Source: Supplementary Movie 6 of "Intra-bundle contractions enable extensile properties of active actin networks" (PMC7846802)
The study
The authors rebuild a minimal cell cortex from purified proteins, without cells. Actin polymerizes on a fluid supported lipid bilayer on glass, where it forms bundles, and they test what myosin motors do to the network. Most experiments use non-muscle myosin II from human platelets, often with the actin-binding protein VASP tethered to the bilayer.

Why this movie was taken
It is a comparison with a different motor. Here skeletal muscle myosin II, purified from rabbit, acts on a bundled network of rabbit muscle actin. Magenta is fluorescent actin (in the standard mixture 10% of monomers carry Atto 488); no separate myosin channel is shown. Single panel, TIRF microscopy, which images only a thin layer next to the glass. One frame every 10 s; the printed clock runs from 10 to 600, taken as seconds. Scale bar 10 µm. The motor concentration, and whether VASP or only methylcellulose bundles the actin here, are not stated for this movie.

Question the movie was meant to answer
How does the arrangement of actin in the network change over about 10 min with skeletal muscle myosin II present?

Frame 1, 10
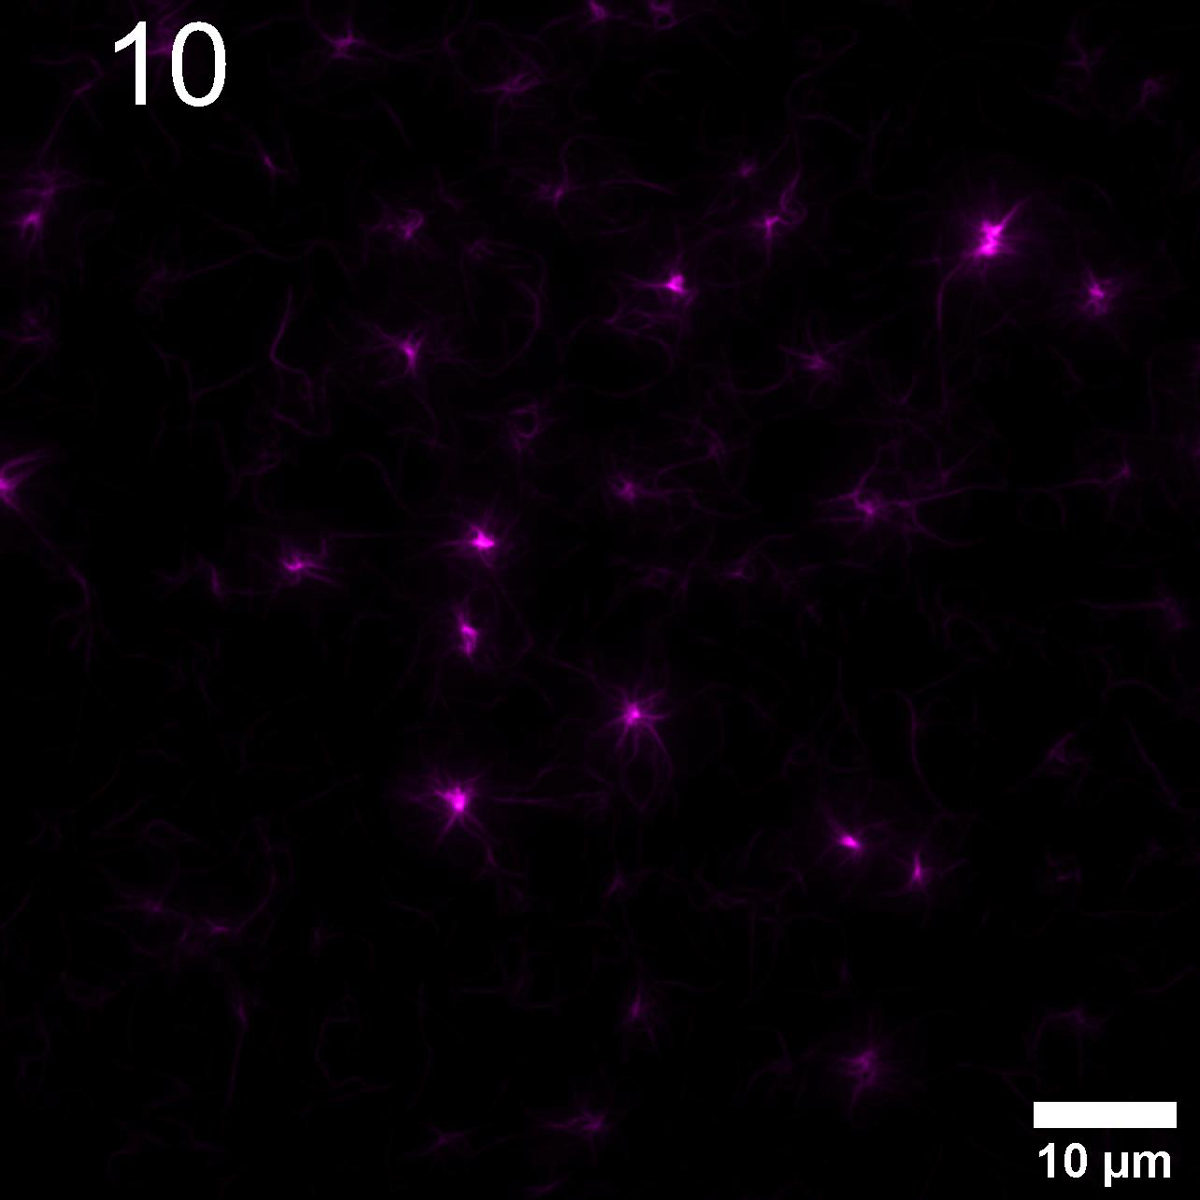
This is a cell cortex reduced to a few purified parts: muscle actin filaments, bundled and held close to a fluid lipid bilayer, plus skeletal muscle myosin II. The bilayer gives the bundles little to anchor against, so motor forces can slide them. Myosin II molecules assemble into bipolar filaments whose heads use ATP to walk toward actin barbed ends. Such a filament, gripping two bundles, can slide them past each other, draw material together, or buckle and sever it. In other reconstituted networks, this can sort filaments into asters with barbed ends gathered at the center. The movie asks what this faster, muscle-type motor does to the arrangement of actin over ten minutes.

Actin is already unevenly distributed at the first time point. Much of the signal sits in scattered dense foci, a micrometer or two across, many with arms radiating several micrometers like asters. Between them run faint, curved bundles, and a few long ones appear to link or approach neighboring foci, so the network is not yet fully separated into islands. Motor-driven gathering has probably begun before this frame, but bundling alone could have made some clusters. Because myosin is unlabelled here and filament polarity is not visible, neither motors in the cores nor inward barbed ends can be confirmed.

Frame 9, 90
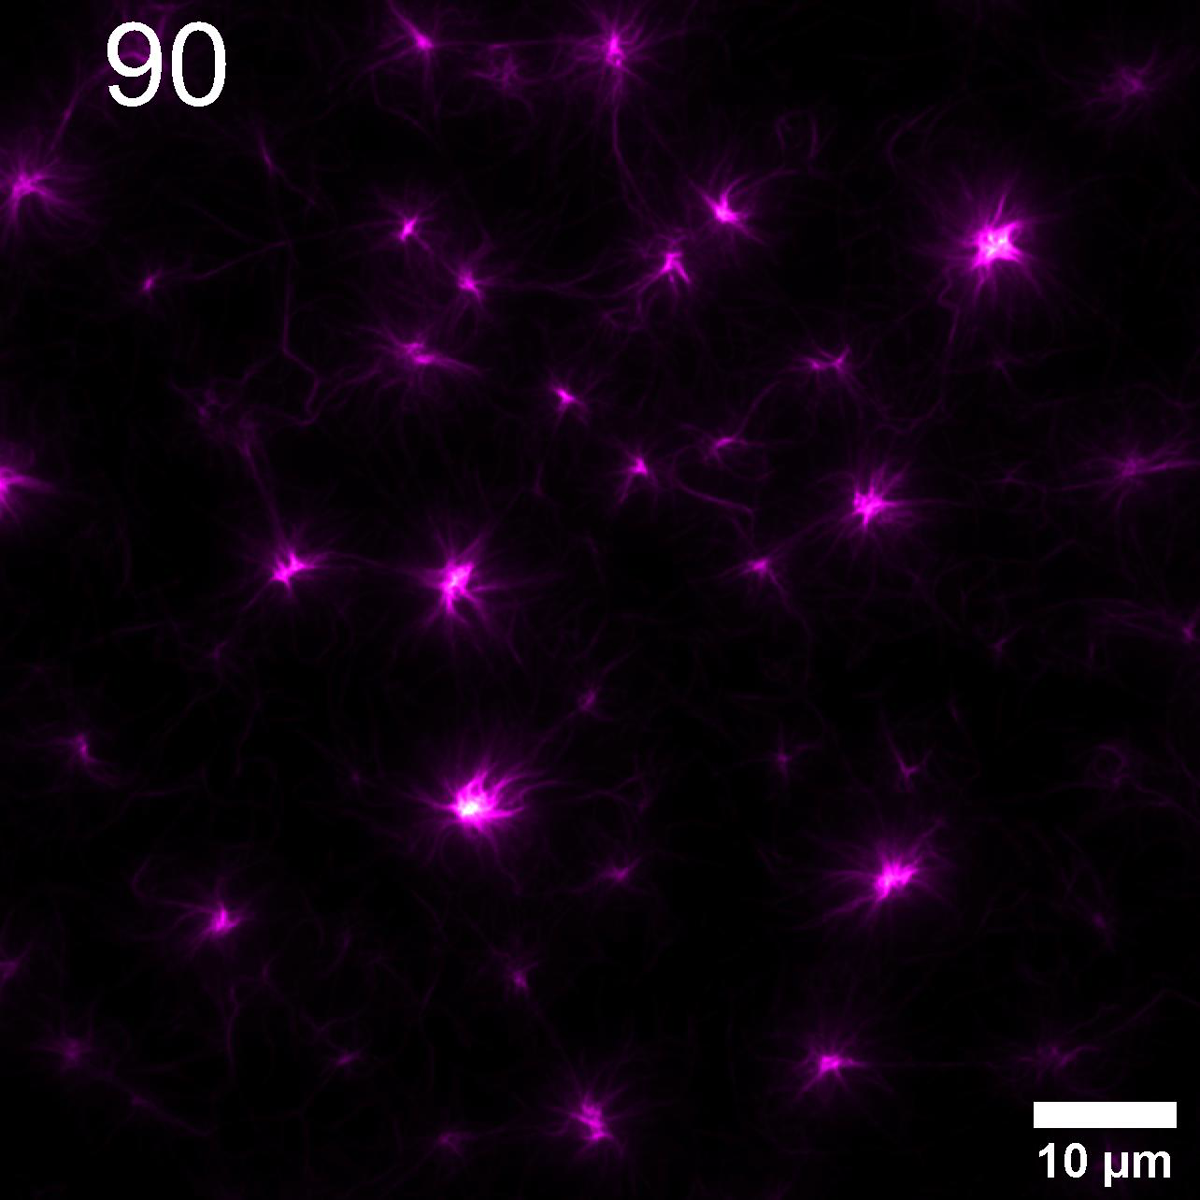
The motors now pull neighbouring asters together and fuse them, while new foci keep condensing between them. At least five pairs merge in this interval. The clearest pair, in the lower centre, starts about 14 µm apart with a faint bundle between them. One aster moves about 2 µm in each of the first two 10 s steps, then about 6 µm between clock 30 and 40 (roughly 0.6 µm/s), and has joined its partner by 50–60, its arms trailing behind. A pair just above it closes about 7 µm between 20 and 30. Such directed travel along a link is hard to explain by diffusion; probably myosin filaments at the foci reel in shared bundles, with little membrane drag to resist.

The merged asters stay star-shaped, with thick arms, so actin is being gathered rather than simply crushed into a clump. Small foci condense from faint bundles about as fast as others fuse, so the number of foci has not yet clearly fallen even though the largest asters grow. Actin signal rises overall, so continued polymerization or actin drawn into the TIRF layer may contribute alongside lateral collection. Long bundles still link some asters, leaving tracks for further mergers.

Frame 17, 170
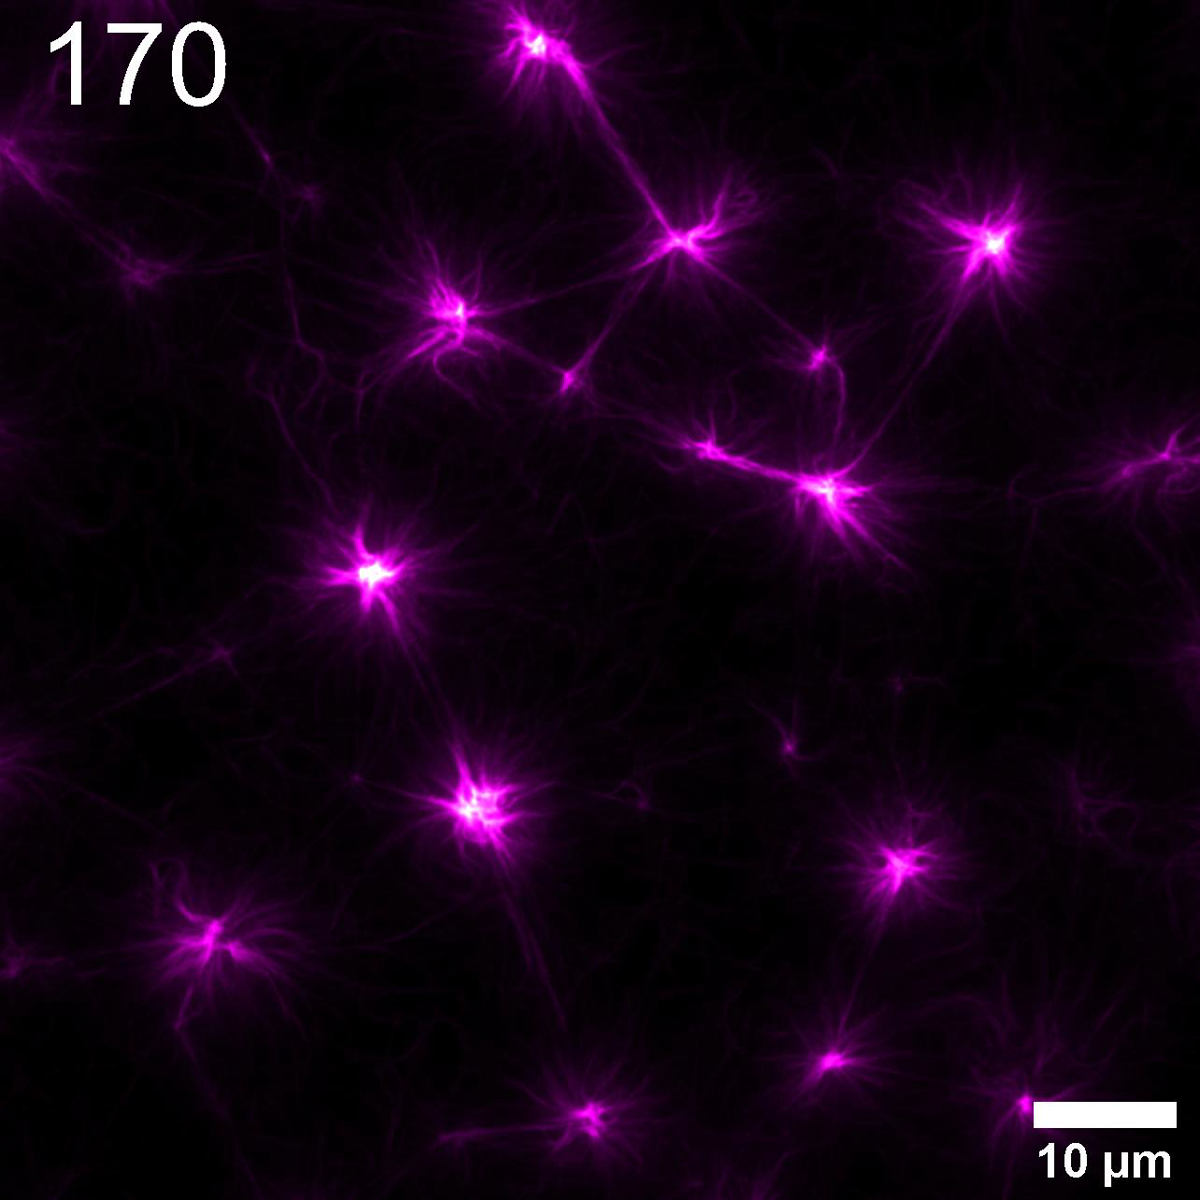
The motors keep fusing asters, and the survivors are now tied into a network of straight, probably tensed bundles. Two asters left of center, about 12 µm apart, approach from both sides and join by clock 130, so each pulls on the other. At the top, a pair closes its last 7 µm or so between clock 130 and 140, faster than its earlier approach. Three neighbors in the upper left likewise become one aster, as do three in the lower left later on.

From about clock 140, bundles between several survivors become straighter and brighter. Thick links probably form as motors align and slide overlapping bundles, while continued actin growth could also brighten them. The aster joined to several neighbors in the upper center hardly moves after clock 120, perhaps because opposing pulls balance. In contrast, the strongly linked pair right of center slowly draws together. Radial arms persist, so fusion has not collapsed these asters into compact clumps.

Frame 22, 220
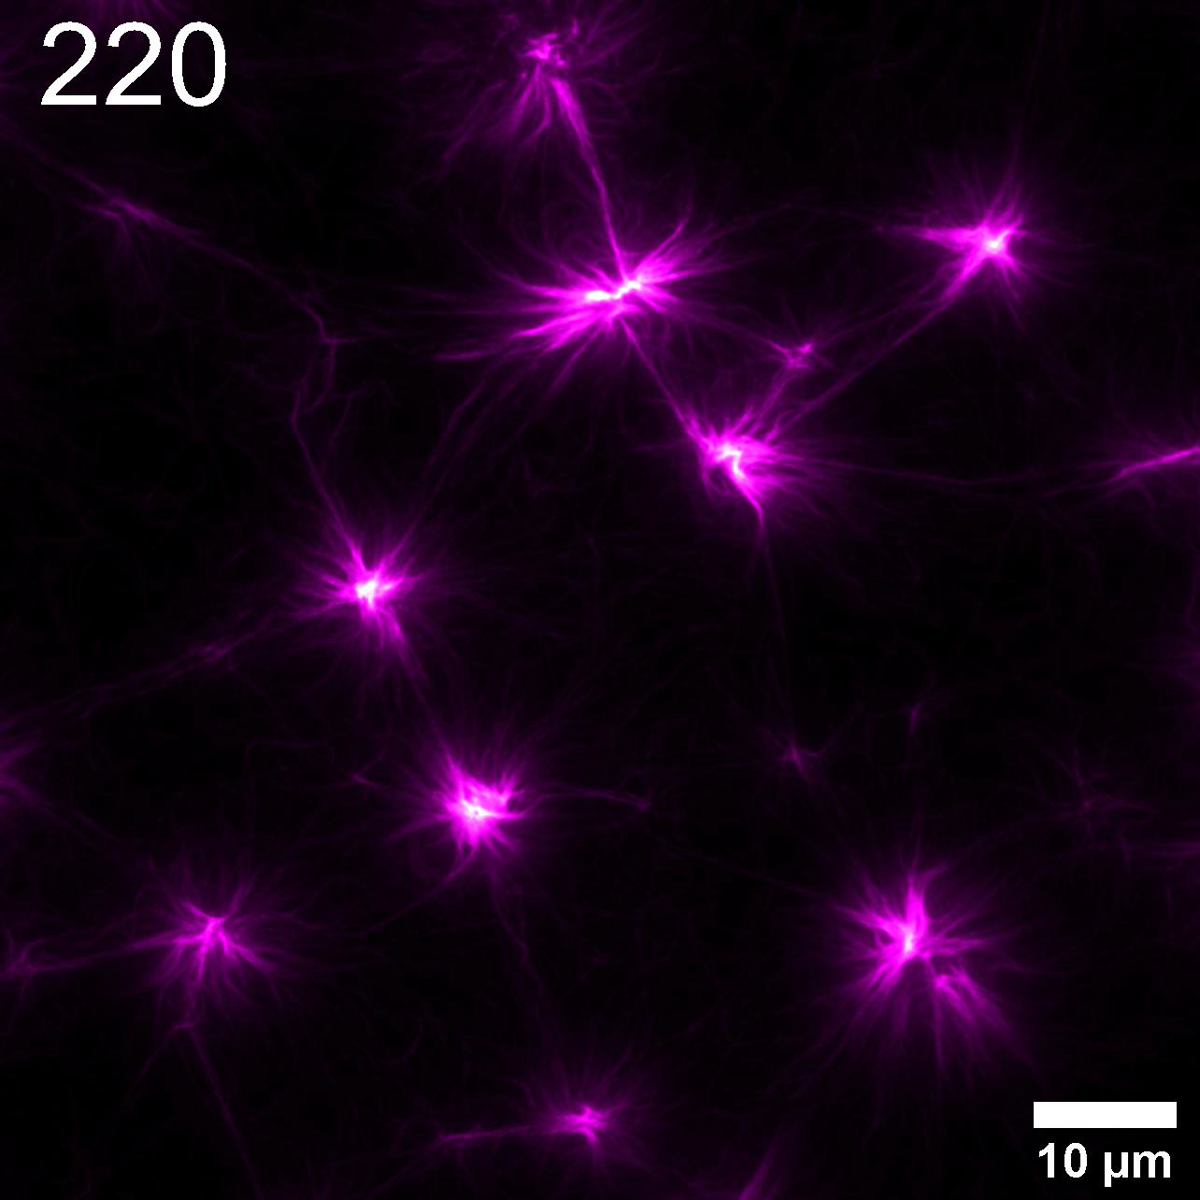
The motors now close gaps in sudden pulls, leaving fewer, larger asters. The tightly linked pair right of center, about 9 µm apart, fuses within 10 s. In the lower right, a bundle between two asters brightens at clock 190 as they approach; they are one by 200, and a third is then drawn up against them.

The largest merger has two steps. The left aster absorbs a small focus by about clock 210, merging their separate pulls on the upper-center aster. That link thickens, and a gap of some 13 µm nearly closes in the next 10 s, roughly 1 µm/s. The previously stalled upper aster moves too, supporting the idea that balanced tension had held it. Left-side arms trail behind, as expected if the core is reeled in along its link.

Meanwhile the top aster's core loses about half its peak brightness and its arms splay toward its remaining bundle. The total actin signal of the core and its surroundings hardly changes, so actin probably spreads from the core into the arms, as tension on the bundle would do, rather than leaving the TIRF layer.

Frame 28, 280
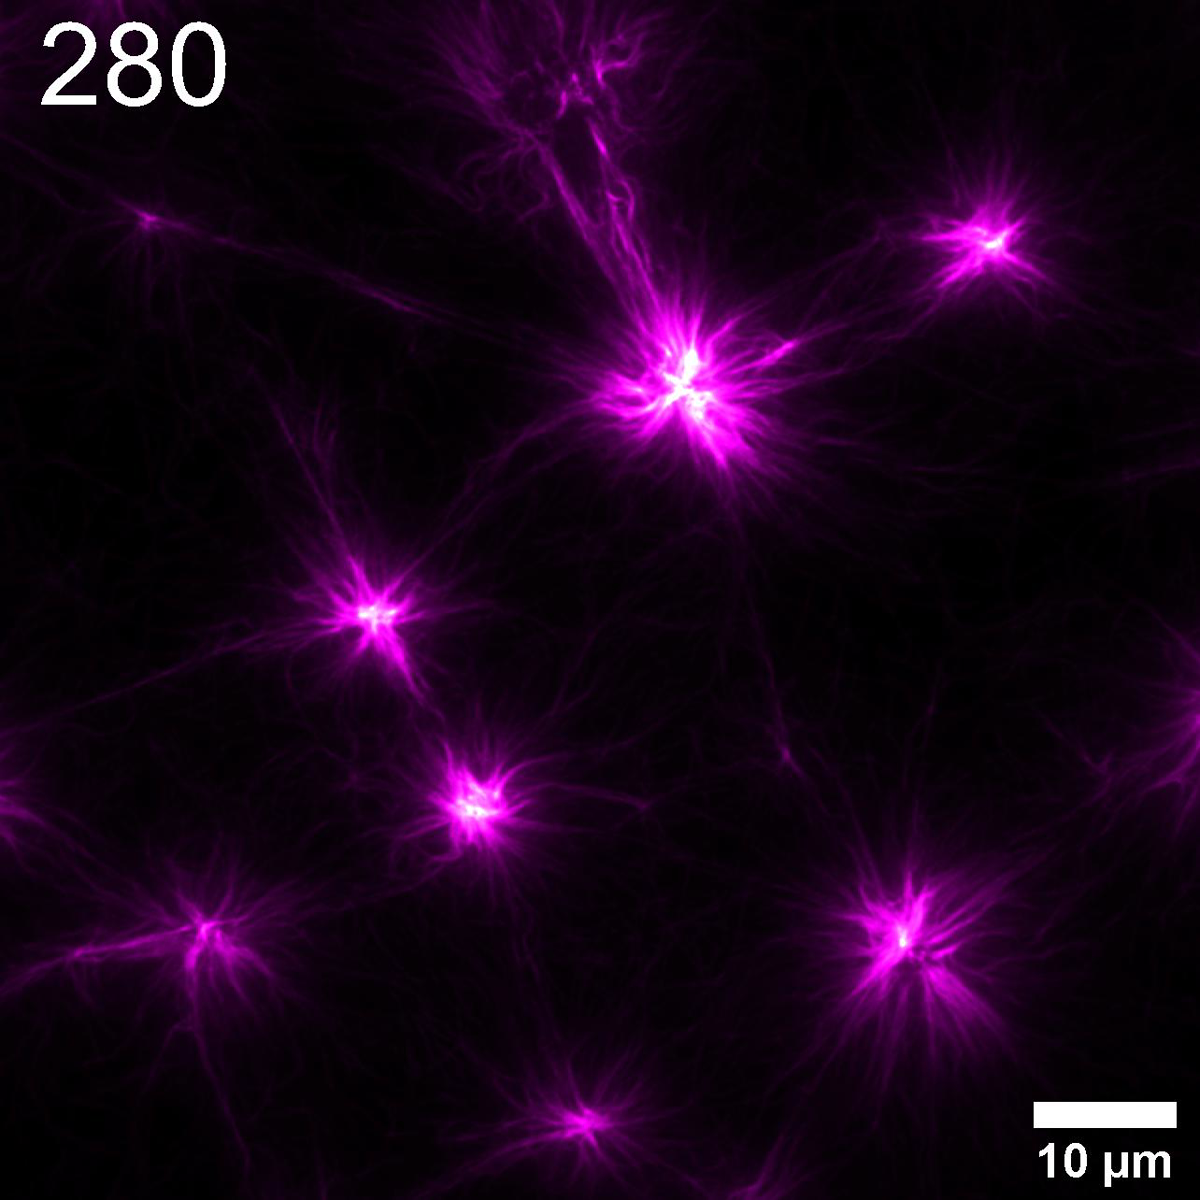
The motors build one dominant aster while tearing up weaker parts of the network. The upper-center aster and its lower-right neighbor begin about 14 µm apart and close slowly to about 7 µm by clock 270 as their link shortens and thickens. They fuse in the next 10 s, so the pull accelerates, perhaps because growing arm overlap gives more motors a grip. The small focus beside them also ends up among the hub's arms.

The top aster comes apart. Its bundle frays at clock 270, and by 280 it is separate, partly wavy strands below a loose, splayed rim without a compact core. This supports actin being pulled out rather than only leaving the TIRF layer. The waviness suggests lost tension, probably from bundle splitting or slipping.

At the left, a kinked bundle detaches from its upper course around clock 240, and by 270 a straight link runs from the upper-left focus to the hub. The network therefore rewires as it coarsens, while weakly linked asters barely move.

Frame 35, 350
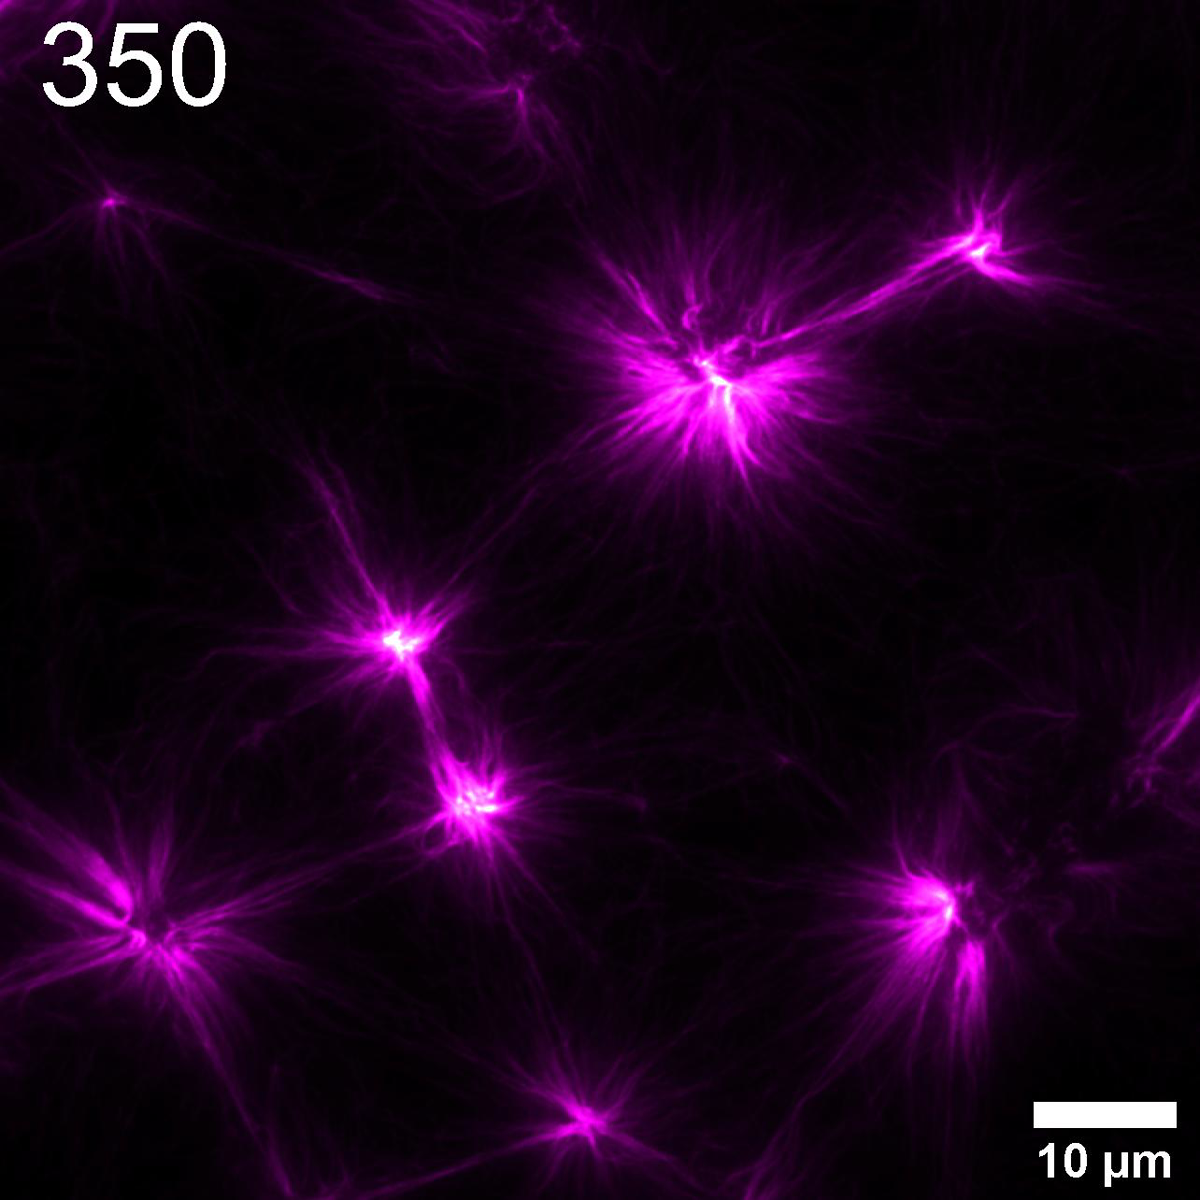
The motors now load the links between asters until the asters fuse or the links fail. At the left, an aster entering along a bundle covers about 10 µm between clock 330 and 340, roughly 1 µm/s, and meets the lower-left aster with its arms trailing. By 350 they are joined around an open, looped center, so the cores have not yet compacted.

Failure appears at the lower right. Between 310 and 330 that aster shifts about 4 µm toward its right-hand neighbor, and by 330 their strengthened link is gone, leaving curled fragments and a one-sided fan of arms. Bundle rupture and recoil probably explain this, though severing by myosin-driven buckling is also possible. The hub likewise loses its last strands to the top aster, and curled actin remains on that side.

Elsewhere tension is still building: the hub's link to the upper-right aster thickens and straightens, as does that between the left-center pair, which closes only about 3 µm. Fusion therefore seems limited by link strength, and perhaps by filament polarity, as well as by motor speed.

